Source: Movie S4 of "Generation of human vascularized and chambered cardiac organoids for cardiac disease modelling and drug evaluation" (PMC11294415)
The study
The authors build cardiac organoids from human induced pluripotent stem cells (hiPSCs) by enveloping hiPSC-derived vascular spheres with hiPSC-derived cardiomyocytes. They test the organoids as models of heart injury and for evaluating drugs.

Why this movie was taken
It is the injured, undrugged example in a set with an uninjured control and an injured organoid given captopril. At day 25 of differentiation, a needle precooled in liquid nitrogen was touched to the organoid for 3 s; function was assessed at day 28. The view is a single fluorescence panel. The movie's caption does not name the green signal; it is most likely Fluo-4 AM, the calcium indicator loaded in this experiment (brighter when calcium rises), with organoids imaged in Tyrode's solution under a fluorescence microscope. The caption does not say where the needle touched. Frame interval, duration and scale are not given, and no clock or scale bar is visible in the two frames seen.

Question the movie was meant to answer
After a local cold injury, what do contraction and the calcium signal look like over time, and how do different regions of the organoid compare?

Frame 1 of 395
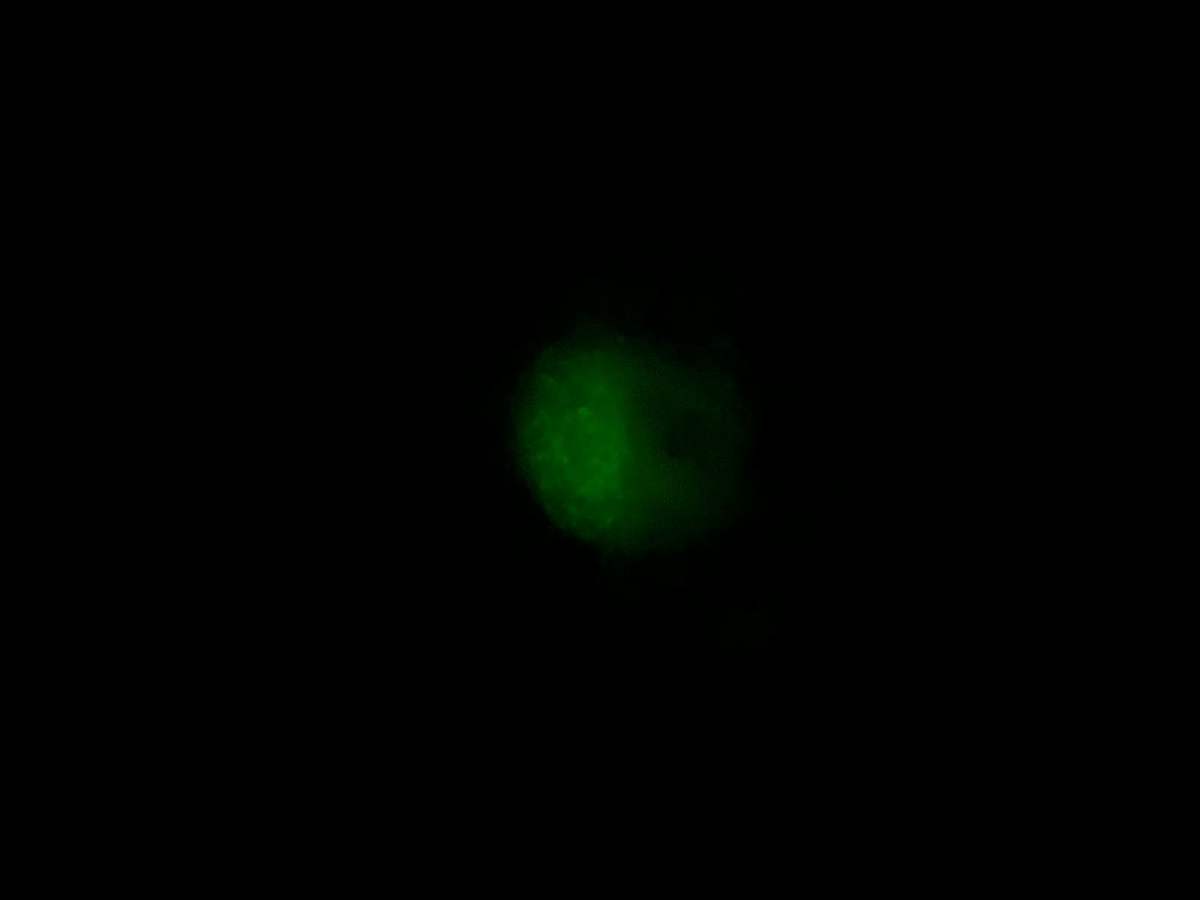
This organoid is a miniature of heart muscle: hiPSC-derived cardiomyocytes wrapped around vascular spheres, which supply vessel-type cells. In a healthy cardiomyocyte, an action potential opens L-type calcium channels, and the entering calcium triggers ryanodine receptors to release more from the sarcoplasmic reticulum. Calcium binds troponin and the sarcomeres shorten; SERCA and the sodium-calcium exchanger then clear it, and the cell relaxes. Gap junctions pass excitation between cells, so the tissue beats as one. A freezing touch ruptures membranes and kills cells locally, and the movie asks whether the survivors, three days on, still cycle calcium and contract together, and whether dead tissue interrupts that spread.

The organoid is already regionally unequal. One half carries a moderate, mottled signal, probably Fluo-4, with a few brighter spots that may be single cells or small clusters holding more dye or calcium. Across a fairly sharp boundary the other half is much dimmer, with a nearly dark patch inside it. Dead cells cannot retain the dye, so this dim side is probably the injury, though poor dye loading, thickness or focus could also dim it. A single frame cannot show whether the brighter half is resting or mid-transient.

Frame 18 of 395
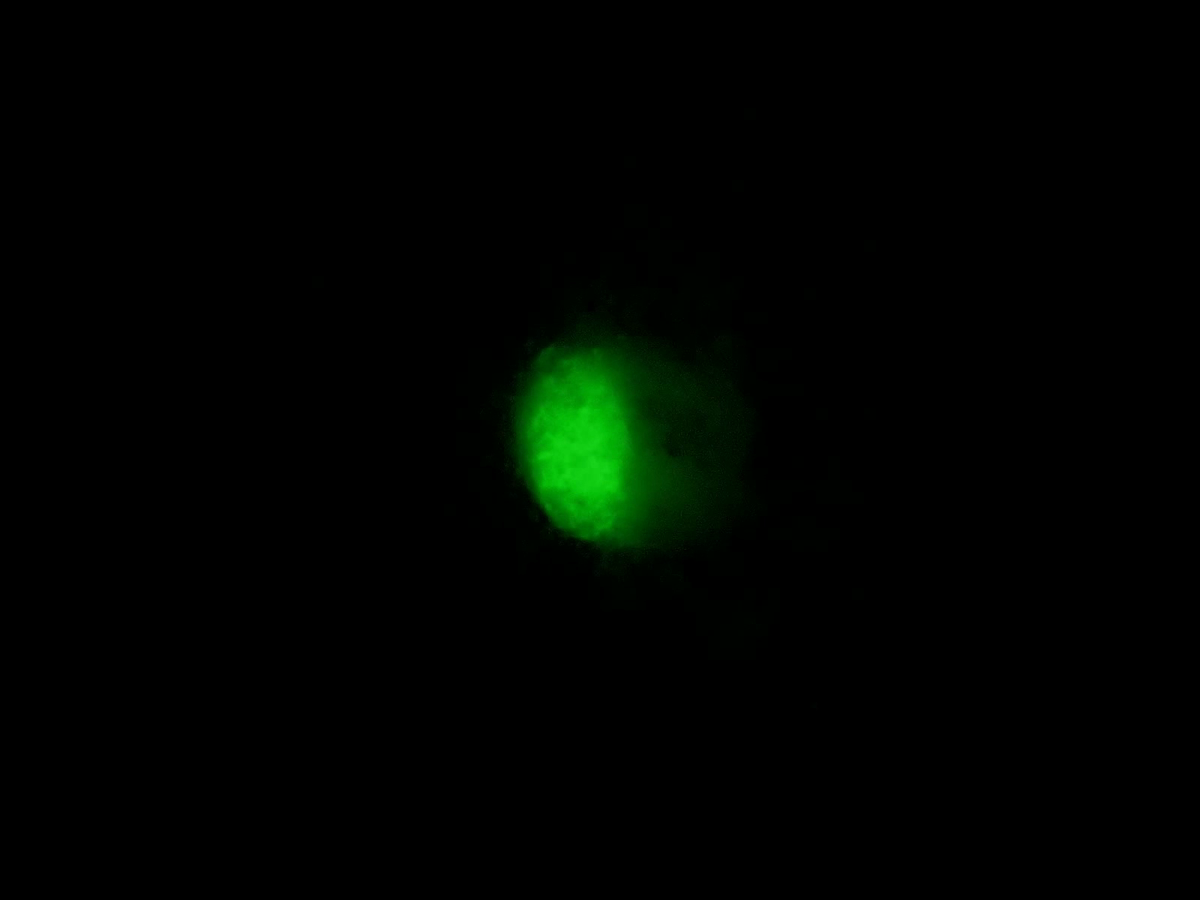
The surviving cardiomyocytes fire together, and calcium floods their cytosol. Frame 1 now reads as near-resting: the brighter half dims slightly through frame 9, probably the tail of an earlier transient, though bleaching could contribute. Fluo-4 then jumps across that whole half by frame 12 and is still climbing at frame 18. This abrupt upstroke fits L-type calcium entry triggering sarcoplasmic reticulum release. No wavefront is resolved, so excitation probably crosses the half quickly through gap junctions, but its starting point cannot be read.

The dim half barely responds. Its dark patch stays dark, and the faint brightening beside the boundary could be scattered light from the active cells or a weak response of its own. That strengthens the case for a region lacking functional, dye-loaded cardiomyocytes, without proving the cold touch caused it. Some texture near the outer edge shifts slightly inward, perhaps contraction, but the brightening makes that uncertain.

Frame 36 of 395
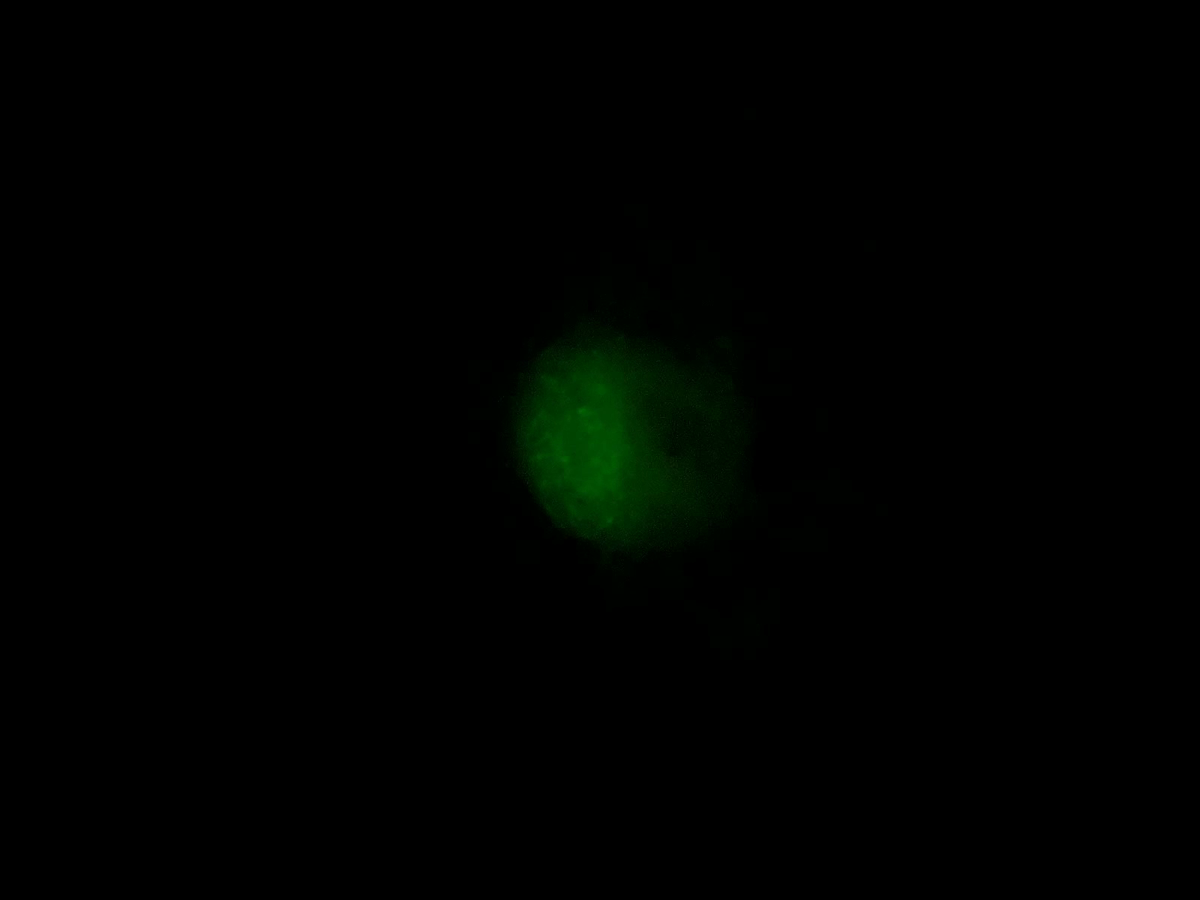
The surviving cardiomyocytes are now clearing their calcium and relaxing. The Fluo-4 signal peaks near frame 18, since it is already lower by frame 21. It falls steeply to about frame 27, then levels off toward a dim baseline by frame 36. This slowing decay fits removal by SERCA and the sodium-calcium exchanger, which slows as cytosolic calcium runs down; bleaching alone would not follow such an abrupt rise. The whole half dims nearly together, so these cells still work as a coupled unit.

A few spots stay visible while their surroundings fade. They are probably cells with more dye or higher resting calcium, perhaps not cardiomyocytes. A bright streak near the outer edge drifts slightly outward, reversing the earlier inward shift, which favours a small contraction followed by relaxation.

The injured-looking half shows no separate transient. Its glow beside the boundary fades with the active half, which favours scattered light over an independent response.

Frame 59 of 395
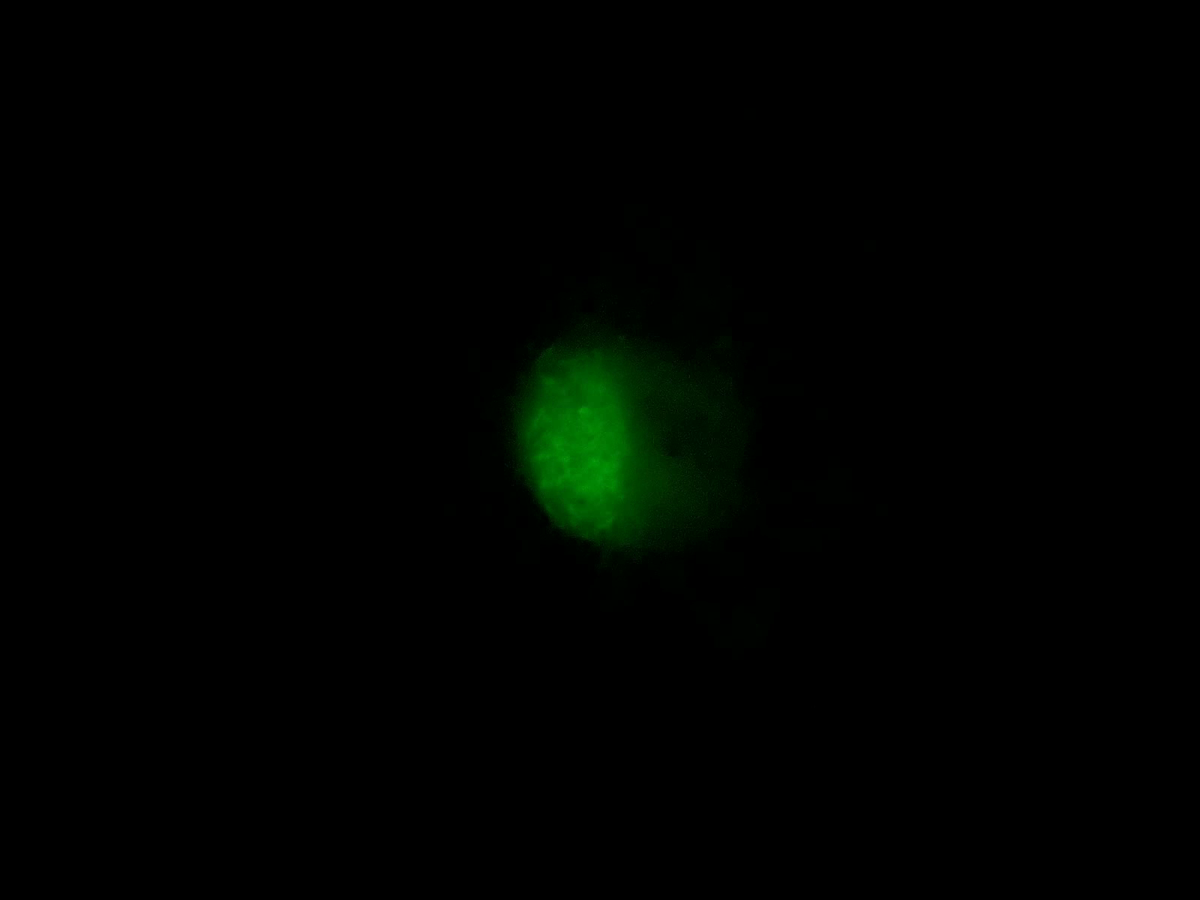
The surviving cardiomyocytes fire a second time, so this half of the organoid is beating repeatedly. Their calcium sinks slightly further through frame 44, a resting phase in which the sarcoplasmic reticulum probably refills and the channels recover. Fluo-4 then starts rising by frame 47, is near its peak at frames 51 to 55, and is well down by frame 59, so the cells are again clearing calcium. The two upstrokes begin about 35 frames apart. hiPSC-derived cardiomyocytes commonly pace themselves, so this is probably spontaneous, though no pacing information is given and one interval cannot establish regularity.

The whole half again rises without a visible wavefront. A streak near its outer edge moves slightly inward with the upstroke and is about halfway back by frame 59, strengthening the case for a small contraction coupled to calcium.

Beyond the boundary, the dim half brightens faintly and in step, less and less with distance until its far part changes little. That gradient fits light spreading from the active muscle. A persistent lack of functional, dye-loaded muscle fits better than a single missed beat.

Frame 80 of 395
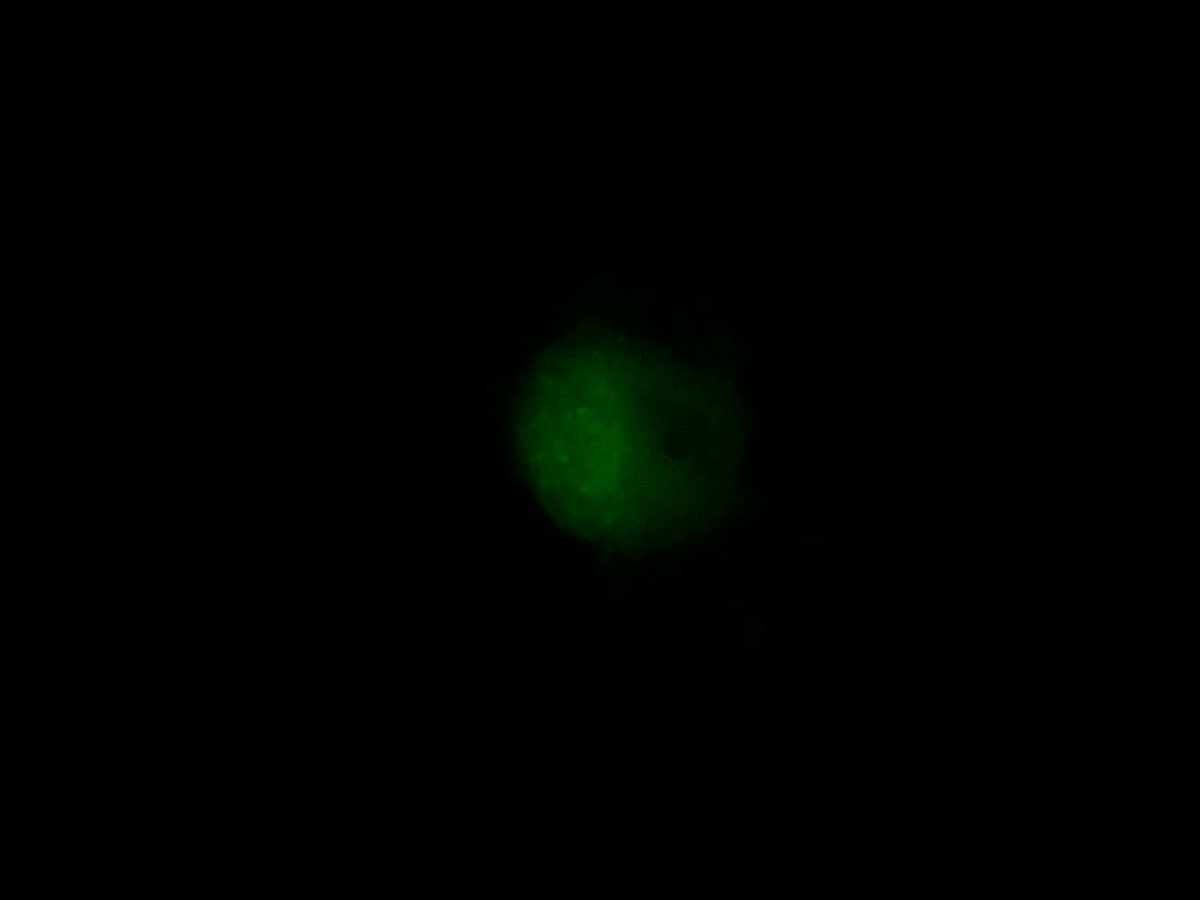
The surviving cardiomyocytes finish clearing the second calcium load and return to rest. Fluo-4 drops sharply from frame 59 to 63, more slowly to about frame 73, then stays nearly flat through frame 80. This repeats the fast-then-slow decay of the first beat, so these cells can still lower their calcium between beats, probably through SERCA and the sodium-calcium exchanger. No third upstroke has started, so the new gap is already nearly as long as the first, about 35 frames. The brighter spots hold their positions during the plateau, as expected of relaxed muscle.

With the active half dim, the injured-looking half still carries a faint, steady glow around its dark patch. Scattered light cannot easily explain the part that barely changes as its neighbour fades. It may come from dye in living cells that are not cycling calcium, from autofluorescence or from background, so this half need not be uniformly dead.

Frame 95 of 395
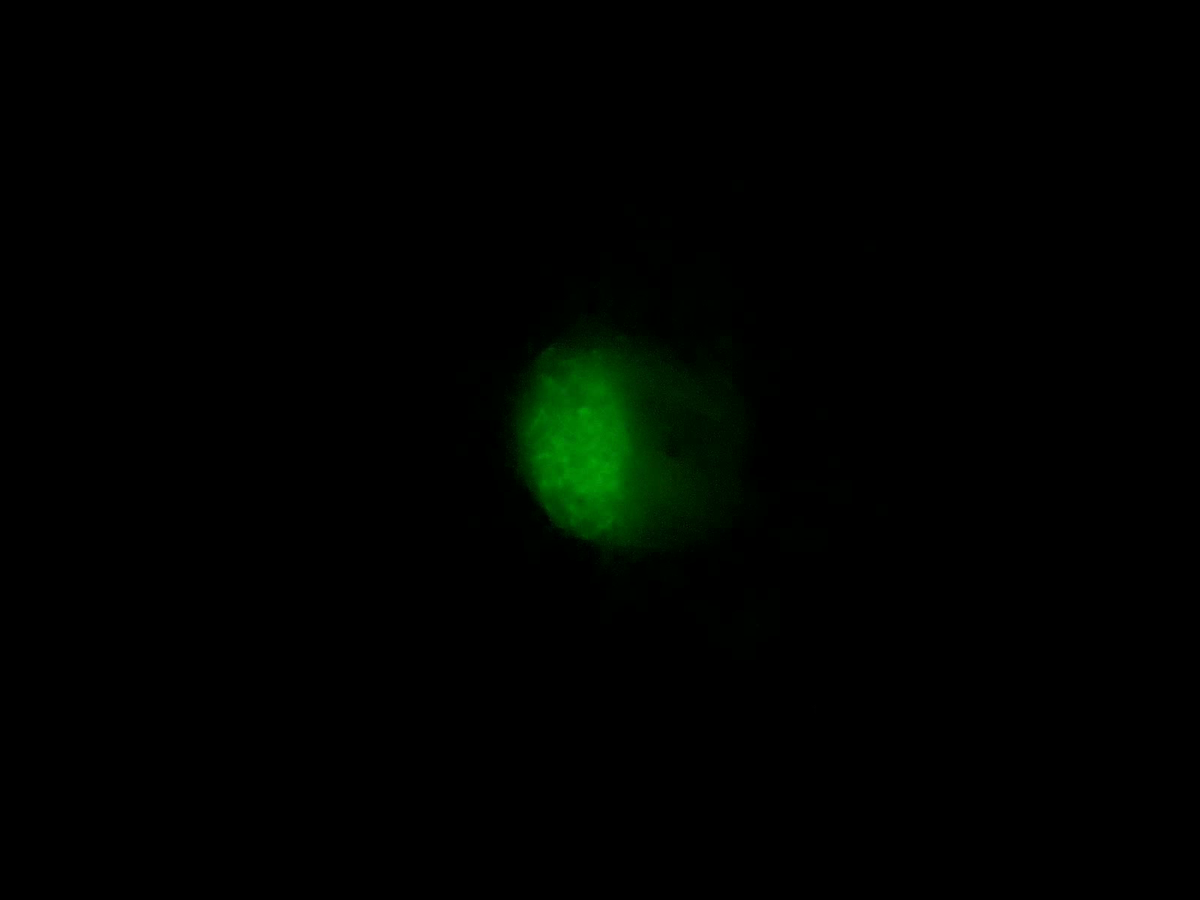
The surviving cardiomyocytes fire a third time, and their calcium is already falling again. Fluo-4 starts up between frames 80 and 83, climbs to a peak near frame 90, and drops sharply by 93 before easing further by 95. This upstroke follows the second by about 35 frames, matching the first interval, so the surviving half is keeping a fairly steady rhythm.

The signal keeps building for several frames after its abrupt onset. hiPSC-derived cardiomyocytes generally lack a regular T-tubule network, which slows the whole-cell rise of calcium (PMC5808345) and could prolong it here; summing slightly staggered cells through the tissue could too.

Bright cells near the outer edge shift inward as calcium rises and are about halfway back at frame 95, when Fluo-4 has also lost more than half of its rise, while a spot deeper in barely moves. The shift therefore fades roughly in step with calcium, as a small contraction would, and does not clearly outlast it. The injured-looking half again fires no transient of its own. Its dark patch looks narrower, perhaps passively tugged by its neighbour or veiled by scattered light.

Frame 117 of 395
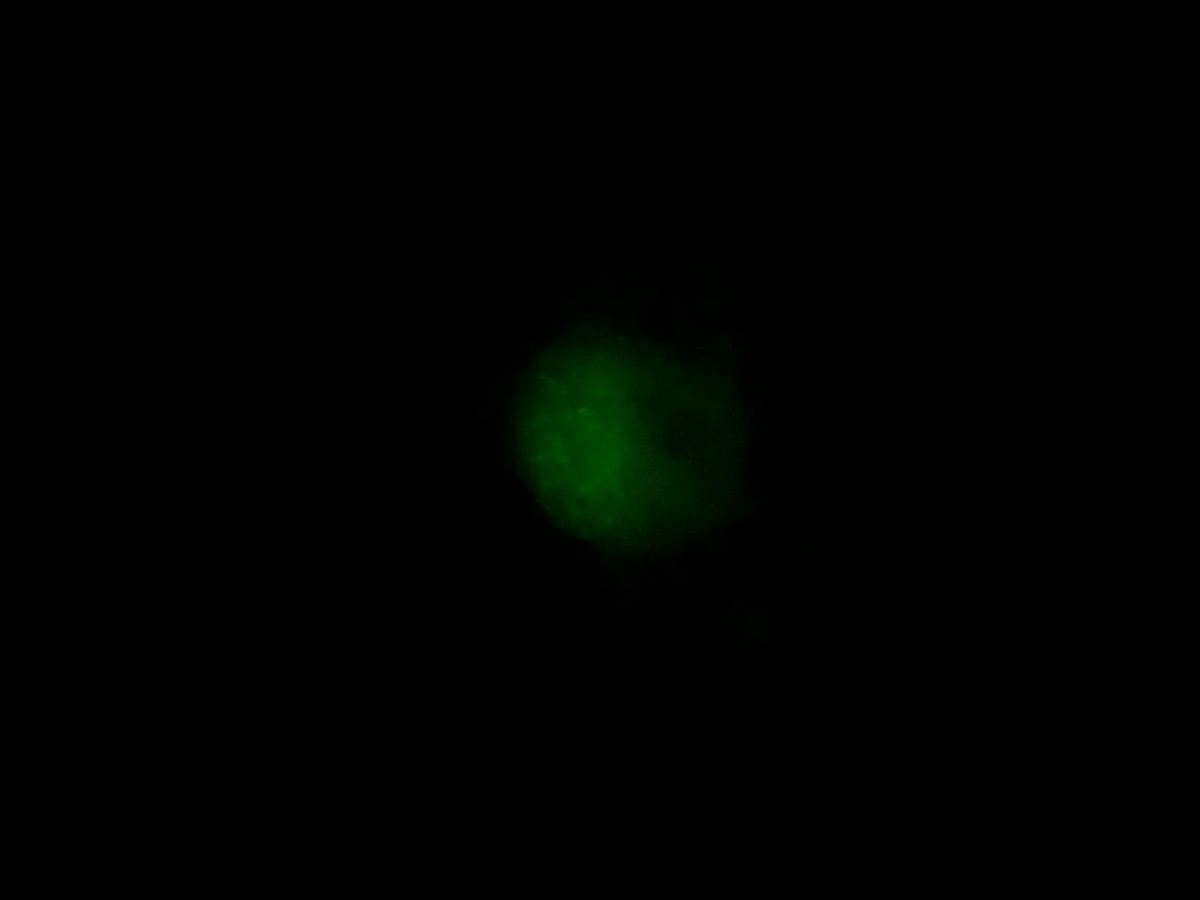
The surviving cardiomyocytes clear their third calcium load and settle back into rest. Fluo-4 falls steeply to about frame 102, more gently to about 110, then stays nearly flat through 117. No fourth upstroke is clear, though at the earlier spacing one is about due. Calcium removal has therefore kept pace over three beats, with no sign of calcium building up between them.

The streak near the outer edge slides back outward mostly by frame 102, while the deeper spot stays put. The muscle thus relaxes as calcium leaves troponin, and has nearly regained its resting length before Fluo-4 levels off.

At rest, the strip bordering the dim half keeps more signal than the outer edge. These border cells may hold higher resting calcium, but thicker tissue or more dye would look similar.

In the injured-looking half, the dark patch looks broad again, yet its darkest spot has hardly moved. That favours scattered light over tugging as the reason it looked narrower.

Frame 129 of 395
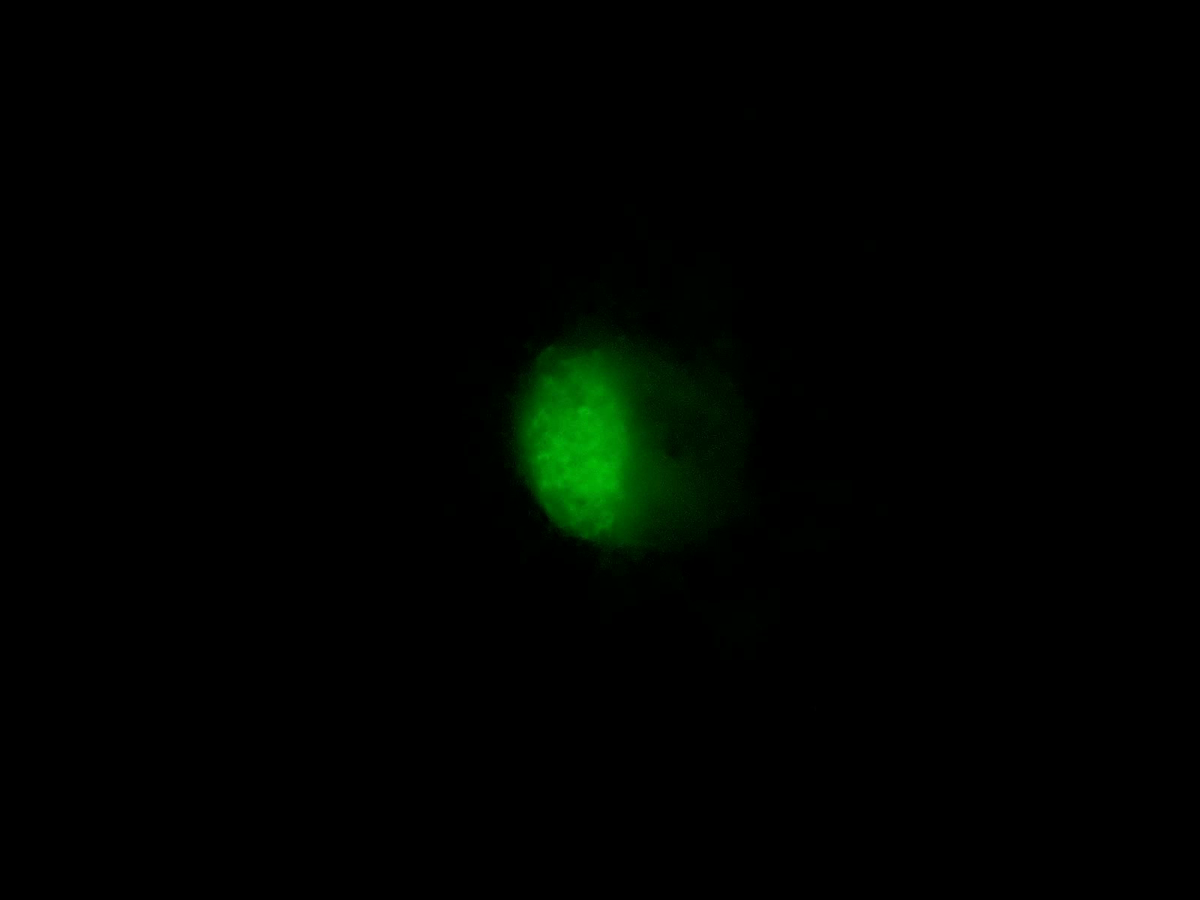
The surviving cardiomyocytes fire a fourth time and are already clearing calcium. Fluo-4 is only just leaving rest at frame 119, jumps across the whole half by 121, peaks near 125 and is falling by 127 to 129. This upstroke comes about 36 to 37 frames after the third, much like the earlier intervals, so the rhythm remains fairly steady.

The streak near the outer edge has shifted inward by frame 121, before calcium peaks. By 129 about two thirds of the shift remains, as does about two thirds of the calcium rise. The return thus follows calcium closely, as a small contraction would. The early, nearly full shift is less easily explained by force, which normally builds behind calcium, so some of it may be an apparent shift as neighbouring cells light up.

The border strip stood out at rest, but tissue farther out brightens proportionally more and evens out the contrast. Part of the strip's resting signal is therefore probably dye or background that does not cycle, rather than simply more dye in equally active cells.

Deeper into the injured-looking half, a fourth beat passes without a transient of its own, and its darkest spot barely moves. That half seems electrically or mechanically silent, though the dim signal could hide weak activity.

